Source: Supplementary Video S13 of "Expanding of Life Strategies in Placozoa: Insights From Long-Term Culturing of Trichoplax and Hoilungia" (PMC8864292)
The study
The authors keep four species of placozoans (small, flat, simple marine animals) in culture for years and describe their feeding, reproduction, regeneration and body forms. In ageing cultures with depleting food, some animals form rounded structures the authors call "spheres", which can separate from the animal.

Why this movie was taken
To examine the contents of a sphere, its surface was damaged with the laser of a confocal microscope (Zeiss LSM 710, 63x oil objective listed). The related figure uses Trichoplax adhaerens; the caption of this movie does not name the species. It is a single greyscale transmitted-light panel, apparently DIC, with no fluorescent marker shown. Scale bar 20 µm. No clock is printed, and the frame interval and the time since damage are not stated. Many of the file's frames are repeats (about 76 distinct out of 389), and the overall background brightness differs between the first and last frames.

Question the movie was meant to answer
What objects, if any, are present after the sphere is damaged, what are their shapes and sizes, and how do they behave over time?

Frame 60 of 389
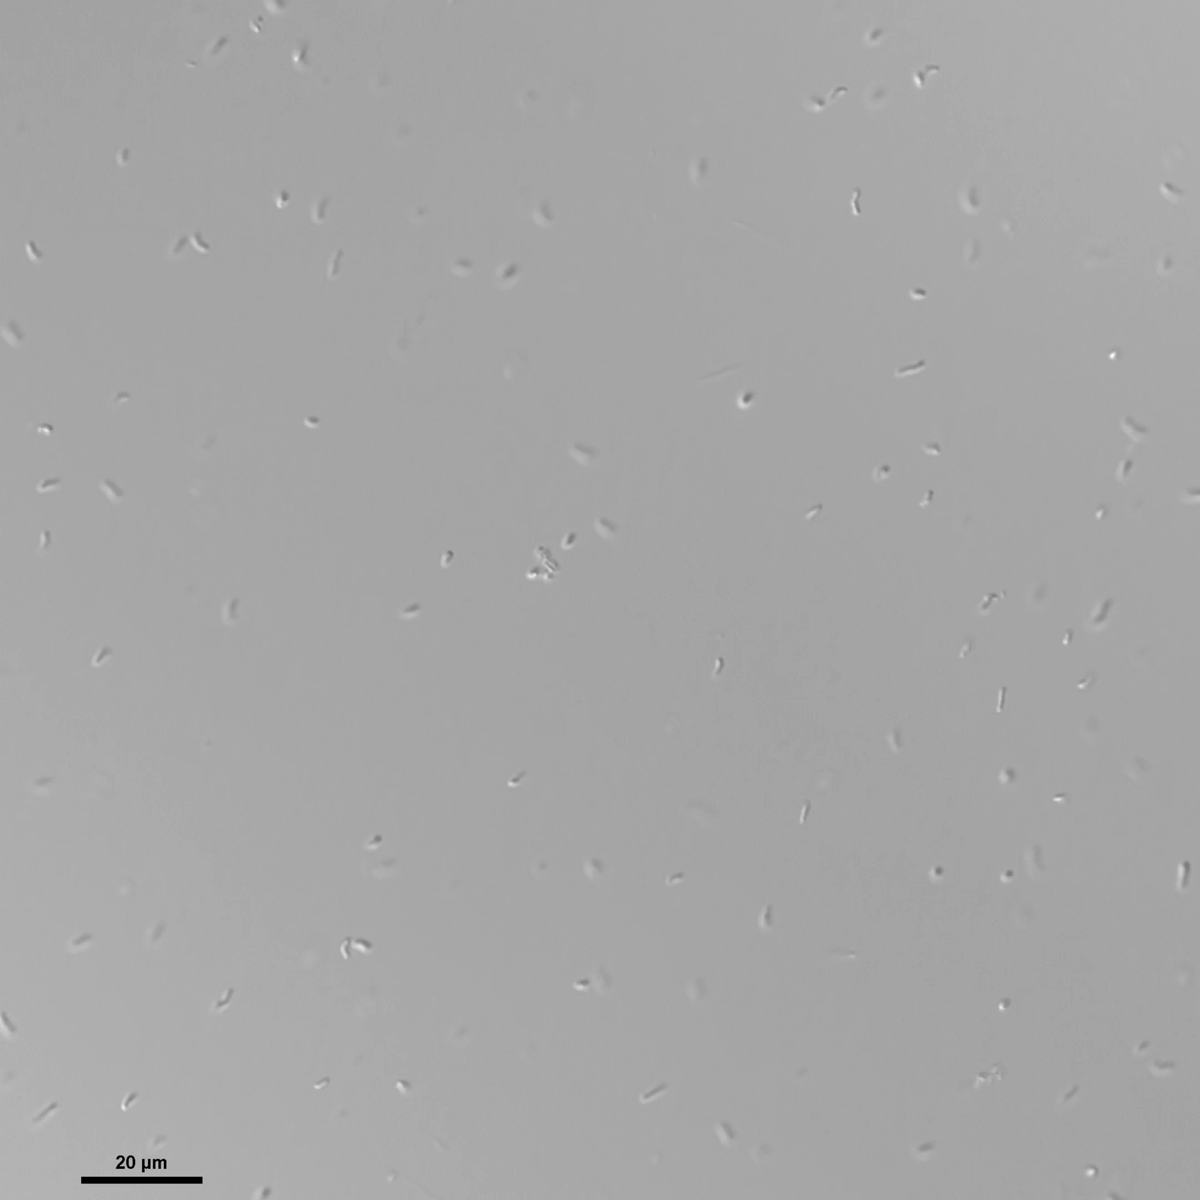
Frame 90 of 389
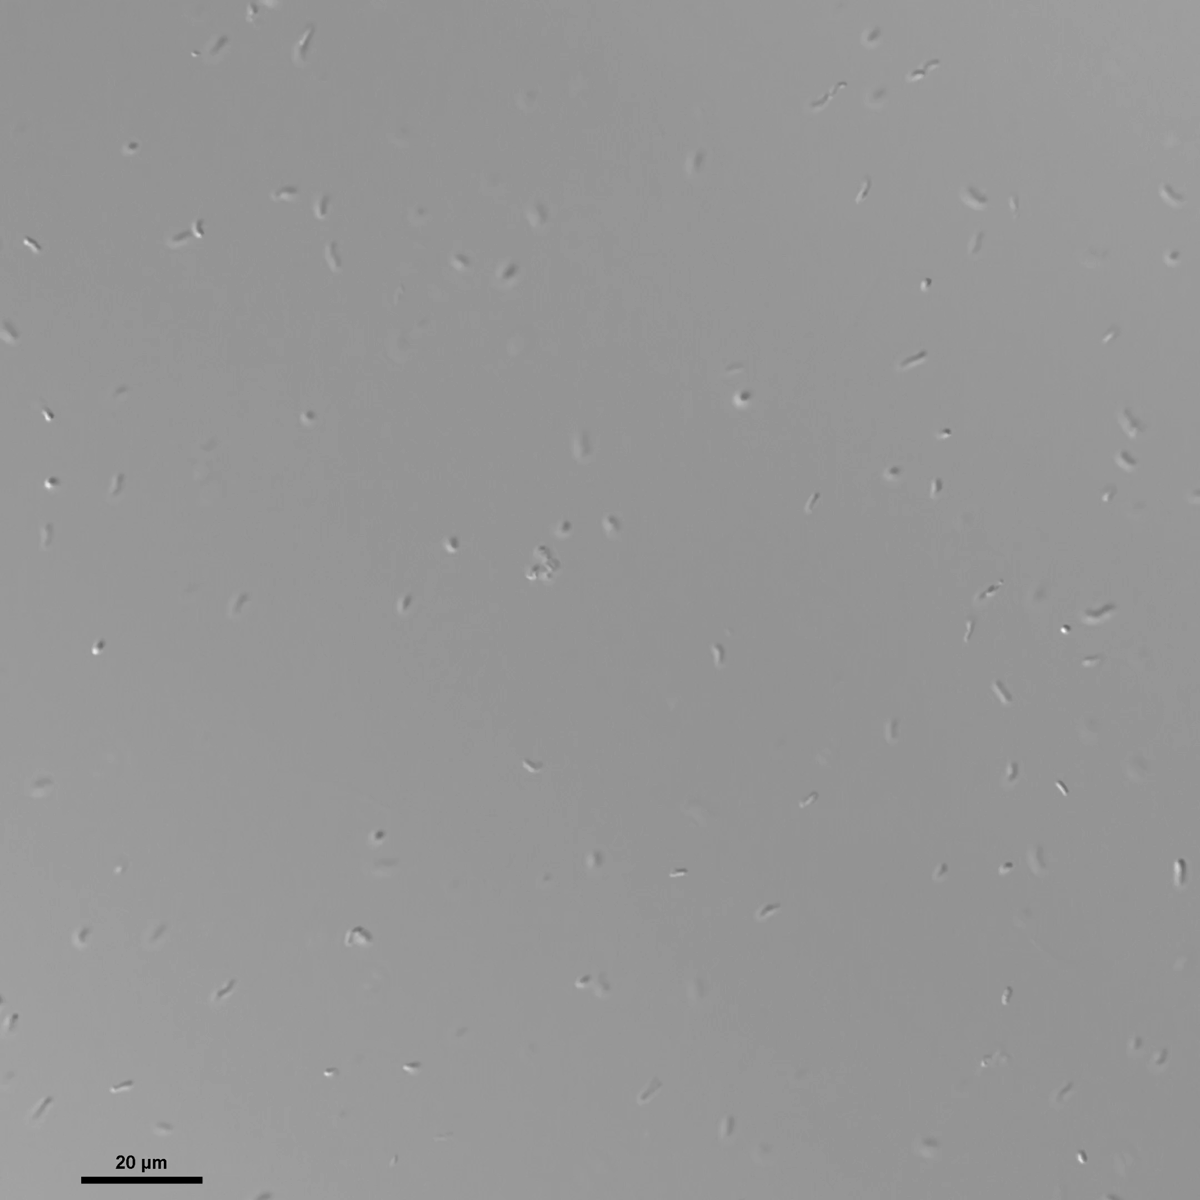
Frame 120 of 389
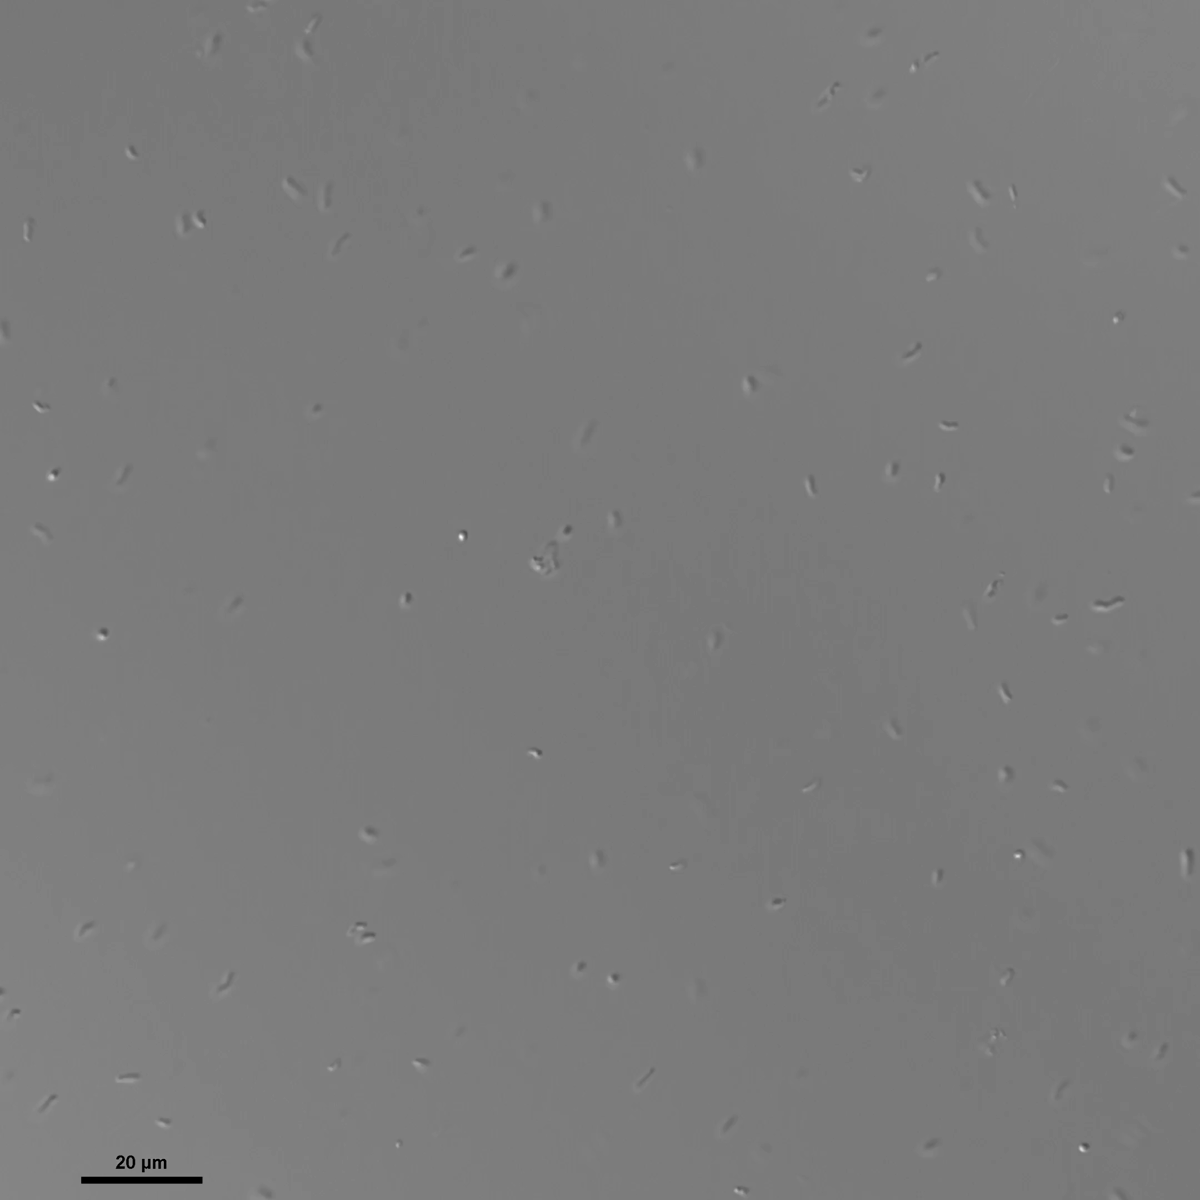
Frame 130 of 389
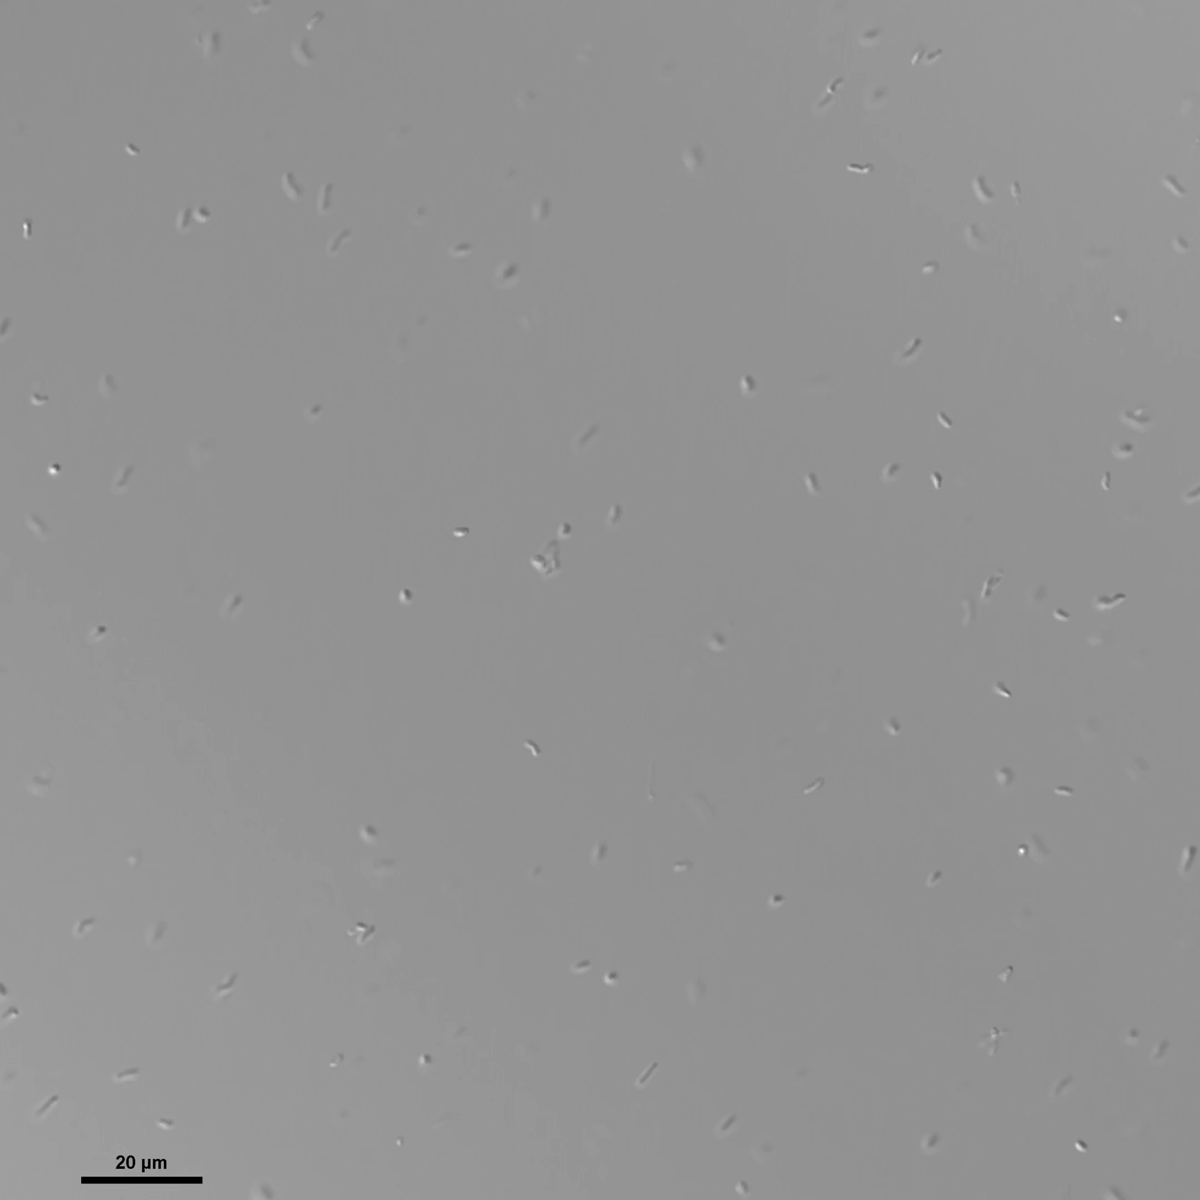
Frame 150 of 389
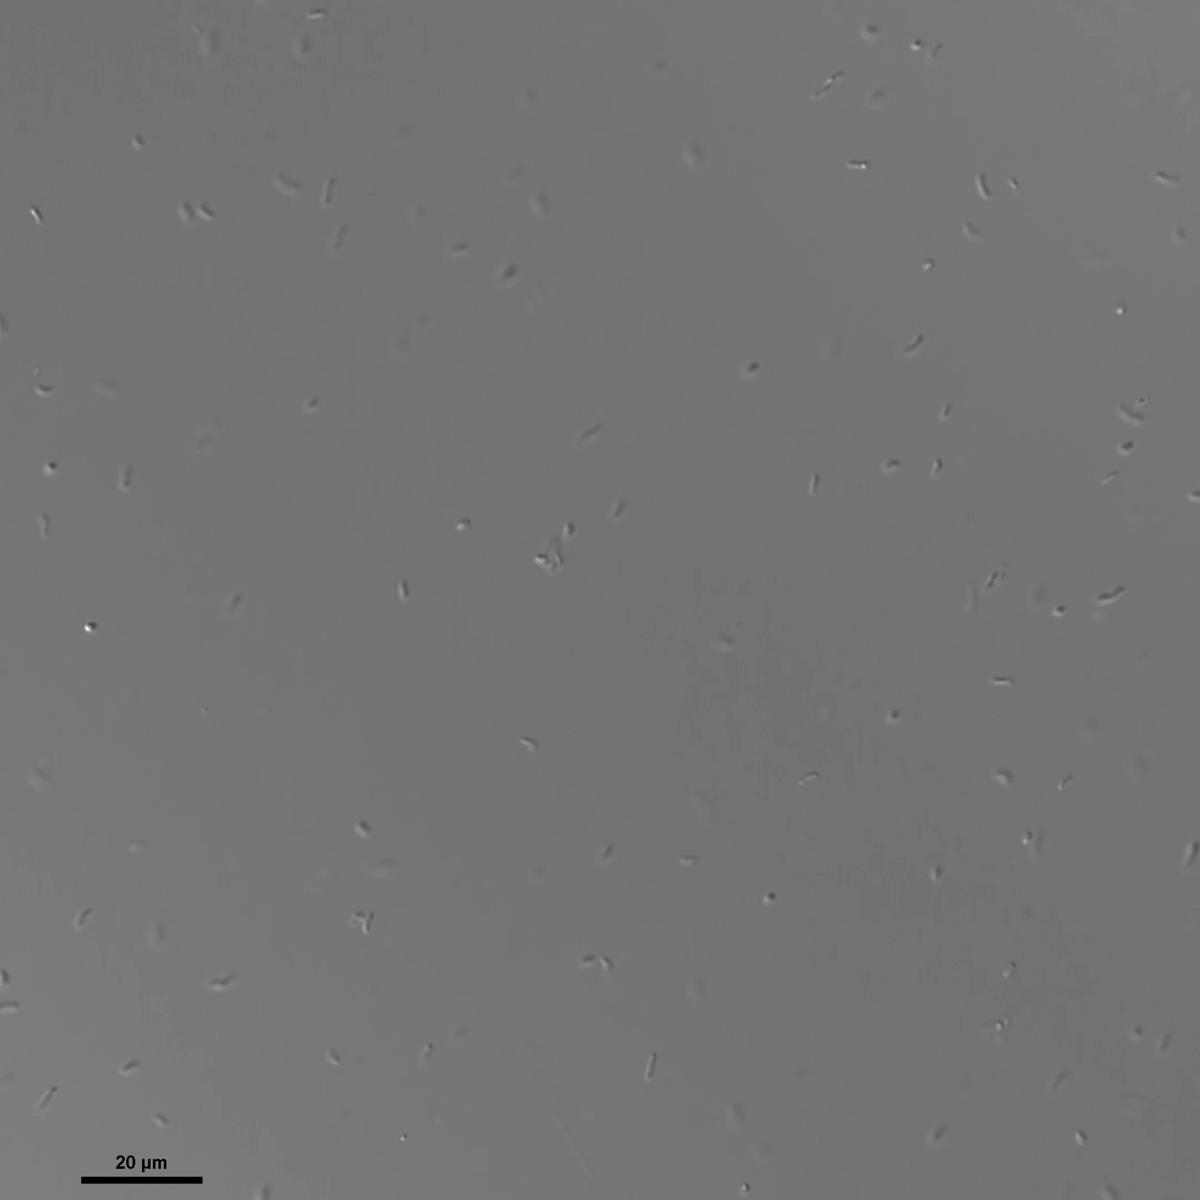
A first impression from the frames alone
One long, thin cell swims by run and reversal among dozens of passive short rods. Frames: the body runs about 7–8 µm along its own axis between distinct images, comes back, and repeats this. Short rods beside it move about 0.5 µm. Flow or Brownian motion would not push one body back and forth along its axis, so this is active motility. Known: run-reverse swimming is common in marine bacteria. Inference: it is longer and thinner than most rods, so the released or ambient microbes probably include at least two types, or one type in two physiological states.

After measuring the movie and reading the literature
One reversing swimmer among drifting bacterial rods
Among about a hundred drifting, jiggling rods filmed after a placozoan "sphere" was cut by laser, one bacterium-sized cell could be followed darting back and forth along its own length and pausing; where it came from and what it is were not tested.

What cannot be settled comes first. The file has no clock, no stain and no image of this field before damage, so speed, identity, viability and origin inside the sphere are untested. One body, in one movie, carries the claim.

The movie holds 39 distinct images, one about every ten file frames. The field creeps 0.39 µm per image; after correction the rods jiggle with a median step of 0.5 µm. Their spreading is close to diffusive, though some rods spread a little faster.

One body behaves differently. I followed it through 26 successive images, f48 to f298. In 15 of 25 steps it moved more than 4 µm, and 13 of the 14 such steps with a readable axis lay within 30 degrees of that axis. It changed direction four times, and neighbours sampled within 30 µm moved at most 1.2 µm meanwhile. A search that was not told where to look found a body at the same place in 22 of 26 images; three misses were beside a masked bright rod and one sighting, the last, is weak. Flow and Brownian motion do not produce this. Active swimming does, and the pattern is run, reverse and pause: for about nine images the body hardly moved, a stage the first reader did not mention.

Other parts of the claim are weaker. The focal body is the only one I could follow, but not the only thin one. After removing noise and the focal body, 15 detections in 13 of 37 images have no match in neighbouring images, and more are visible by eye. They may be swimmers or cells crossing the focal plane; none was tracked. "Thin" is not supported, since the width is no smaller than that of rods. "Long" is uncertain: length runs from 2.8 to 8.3 µm, rises with mean step and goes with lower contrast, as smear or tilt would give. Against smear, its link with the incoming step alone is not significant, and one slow image still measures 4.8 µm. A second cell type is therefore open.

The paper calls the particles bacteria-sized and of unknown identity, and reports division and DAPI labelling; the passages I read describe no swimming. Its figures of this experiment, Fig. 7 and S8, are stills. Rods also lie outside an intact-looking sphere in Video 14, so the swimmer may be an ordinary culture bacterium. Run-reverse swimming is well known in marine bacteria (PMC12173485). What remains new is small: at least one cell in this field swims.

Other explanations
1) Local flow: about 2%; neighbours do not share the motion. 2) Brownian motion: <1%; steps over 10 times the rod median. 3) Swap between swimmers: 15-20%; each part would still need a swimmer. 4) The long look is mainly motion smear or tilt of an ordinary rod: about 60%. For: rho 0.64 and -0.71. Against: only one of two step measures is significant, and f88 is 4.8 µm long between small steps (2.5 in, 1.7 out), above the rod 95th percentile of 4.0 µm. 5) A truly longer motile cell: about 35%, of one or another taxon; not separable here. 6) Detached cilium or host fragment: about 3%. 7) Compression artefact: rejected for the focal body, but it accounts for 12 of 28 detector hits.

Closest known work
Nearest opened: PMC12173485 (opened, passages), a modelling paper that states run-reverse is common in marine bacteria, with speeds 1-1000 µm/s. Same: back-and-forth swimming. Different: no placozoan, simulated swimmers. Left as new: only that one such cell is visible in this movie. PMC6784892 (opened): intracellular symbionts of Trichoplax H2; search for motil, flagell, swim, chemotaxis gave no match. PMC8639732 (opened in part): fiber cells engulf bacteria, no swimming bacteria in the passages read. Abstracts only: PMC4659942, PMC5435708, PMC3707849, on tracked swimming patterns of bacteria.

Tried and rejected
Whole-field drift as cause: measured, removed. Gate-limited rod statistics: widened; the 4 large rod links come with abrupt area jumps. Thin-body detector: fails on compressed f178, f188, f268 and misses most streaks seen by eye. Automatic seeded segmentation merges the body with the bright rod at f98, f118, f128, f238, giving false positions and angles; masked, seed-free search recovered f238 but not f98, f118, f128. Length against orientation as scan-distortion test: contaminated by noise, 5 horizontal cases. Video 14 transients: inconclusive.

